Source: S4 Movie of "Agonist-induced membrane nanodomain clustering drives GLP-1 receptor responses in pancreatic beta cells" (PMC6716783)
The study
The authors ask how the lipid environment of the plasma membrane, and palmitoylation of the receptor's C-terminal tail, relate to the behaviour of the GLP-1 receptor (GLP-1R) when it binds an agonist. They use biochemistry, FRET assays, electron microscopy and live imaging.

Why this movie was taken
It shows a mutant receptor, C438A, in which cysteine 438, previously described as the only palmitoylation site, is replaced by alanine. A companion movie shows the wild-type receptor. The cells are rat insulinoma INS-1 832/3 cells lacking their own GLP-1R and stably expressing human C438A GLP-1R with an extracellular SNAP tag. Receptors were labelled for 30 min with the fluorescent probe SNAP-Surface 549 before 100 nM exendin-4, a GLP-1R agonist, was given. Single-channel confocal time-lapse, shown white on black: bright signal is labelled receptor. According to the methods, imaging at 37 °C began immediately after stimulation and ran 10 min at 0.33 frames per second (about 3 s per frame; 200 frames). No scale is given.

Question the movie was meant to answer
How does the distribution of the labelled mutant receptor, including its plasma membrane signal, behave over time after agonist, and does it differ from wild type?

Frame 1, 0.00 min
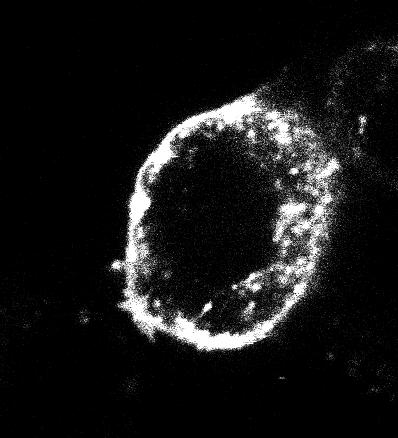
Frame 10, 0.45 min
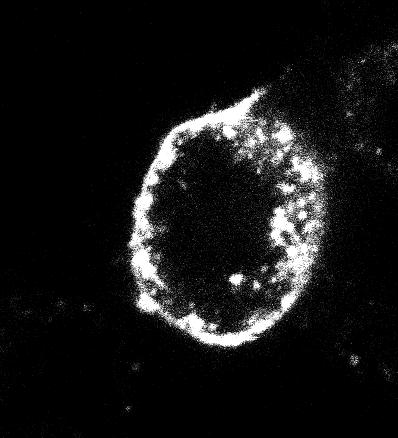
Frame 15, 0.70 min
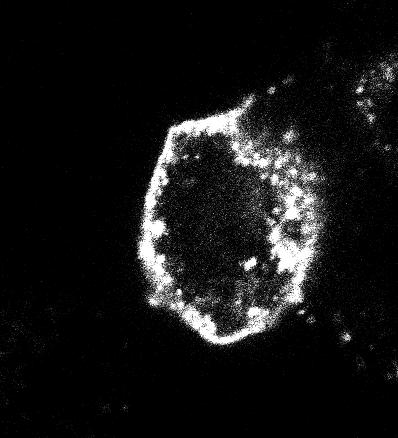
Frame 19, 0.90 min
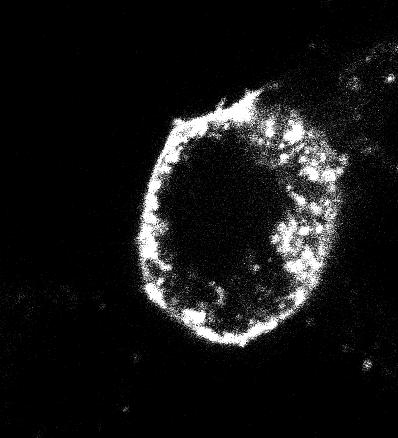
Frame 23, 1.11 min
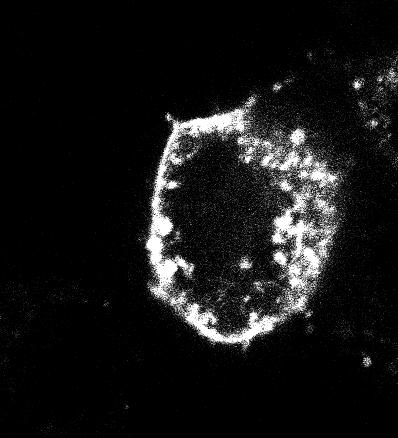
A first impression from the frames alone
C438A receptor stays in a continuous surface layer for ten minutes, and the surface share may rise after an early dip. Frames: the rim is still continuous at 10.00 min, while the neighbour-facing cytoplasm goes from densely crowded to sparse discrete puncta. The notes measured the rim share at about 27% at start, 24% at 2 min and 35% from 6 min, with the interior dimming by about 44%. Other work: wild-type GLP-1R is rapidly internalised after exendin-4, and the companion wild-type field loses its rim. Inference: the dip and rebound could mean a short pulse of uptake followed by recycling, a different phenotype from simple failure to internalise. Focal drift, early rim saturation and bleaching could mimic it.

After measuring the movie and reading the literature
Receptor rim persists; surface-share 'rebound' probably reflects imaging slice
In the one mutant cell filmed, a GLP-1 receptor lacking its lipid-tagging site keeps a continuous but fading surface layer for ten minutes after drug, and its surface share recovers mainly because the inside of the imaged slice gets dimmer, so the movie gives no good evidence that receptors return.

Untested first: there is one mutant cell, one plane, no vehicle control, no focus marker and no recycling assay. What follows describes that cell; the cause is inferred.

After exendin-4, wild-type GLP-1 receptor leaves the beta-cell surface within minutes. The first reader saw that C438A keeps a continuous rim, whose share of signal dips and then rises, and suggested uptake followed by recycling.

The description holds. The rim covers 87-100% of the outline in every sampled frame. Its share goes 21, 15, 27% with an outline-based band and 42, 35, 44% with a band anchored on the membrane ridge. Interior mean falls 42%. The same method finds loss in the one wild-type INS-1 movie, 33 to 12%.

Recycling is not supported. If receptor returned, the rim should gain what the interior loses. The outline-based rim appeared to rebound, 0.73 to 1.04, but its outline moved from 12 to 8 px off the membrane. Anchored on the ridge, total rim signal stays near 0.82-0.85 after its early fall; for narrower and wider bands it rises to 0.94 or falls to 0.77. Rim gain supplies 24% of the share rise at most; interior loss supplies the rest. Left and bottom rims end at 0.69 and 0.67 of their start. Against this, the neighbour-facing side rises to 1.31 and the top from 0.62 to 0.85. The neighbour-facing edge also turns from an oblique blur to a sharp line, so geometry may explain it, though local receptor gain is not excluded.

The section itself changes: the nuclear shadow shrinks about eightfold and regrows, tracking rim share (Spearman 0.80-0.83, 13 points), and cell outline area shrinks and regrows. This correlation is partly circular, and S3 correlates too. The stronger comparison is S1, the one opened movie with an obvious plane excursion: wild-type CHO receptor goes 32, 17, 32% as its nucleus leaves and returns, although its dip also includes real uptake. Early saturation hides some mutant rim loss; bleaching may add to fading.

The source paper already reports slower, partial surface loss for C438A (Fig 5I, n = 4), citing this movie, and no effect on recycling over hours. S4J could not be opened. In the same parent cell line, recycling after exendin-4 is slower than after GLP-1.

Conclusion: persistence is real and published. The share rebound is real as a number and most likely (75%) sectioning on top of slow uptake; return of receptor stays at about 7%.

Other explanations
(1) Short uptake pulse then recycling, about 7%. For: share dips and rises, interior empties, right and top rims rise, narrow-band rim +13%. Against: left and bottom rims end at 0.67-0.69, interior loss is not matched by total rim gain, and recycling after exendin-4 is published as slow relative to GLP-1. No recycling assay is available here. (2) Real redistribution towards the neighbour-facing membrane, about 5%: fits the right-side rise, but that edge also turned upright. (3) Photobleaching as main cause, about 8%: can explain fading but uniform bleaching cannot alter share. (4) Saturation, contributory: lowers the initial share and hides early rim loss; rim saturation is flat after frame 31, so it does not create the later rise. (5) Loss of internal fluorescence by degradation or quenching within 10 min, about 5%: untested.

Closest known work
PMC6716783 (source, opened) is nearest: same mutant, cells, probe and agonist, and it plots surface retention with slow partial loss; it does not plot rim share. PMC7664906 (opened, passages): wild-type SNAP-GLP-1R in INS-1 832/3, recycling slower after exendin-4 than GLP-1, cleavable probe; no C438A seen in the passages. PMC5913239 (opened, passages): cleavable-probe internalisation and recycling in MIN6B1, recycling read 30 min after a 15-min pulse; different agonists compared. PMC7921015 (title and abstract only): trafficking and recycling with other agonists. Left as new: only the share dip and rise in one cell, which is most likely a sectioning effect.

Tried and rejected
A check rim mask counted pixels outside the cell and was discarded. A check returned nothing and was rerun. The outline-based rim suggested a full rim rebound; a check showed its outline-to-membrane offset shrinks from 12 to 8 px, so ridge-anchored bands are preferred, with three widths reported because the small rim change depends on width in sign. Outline bands in a check missed the membrane in the CHO movies and were replaced.

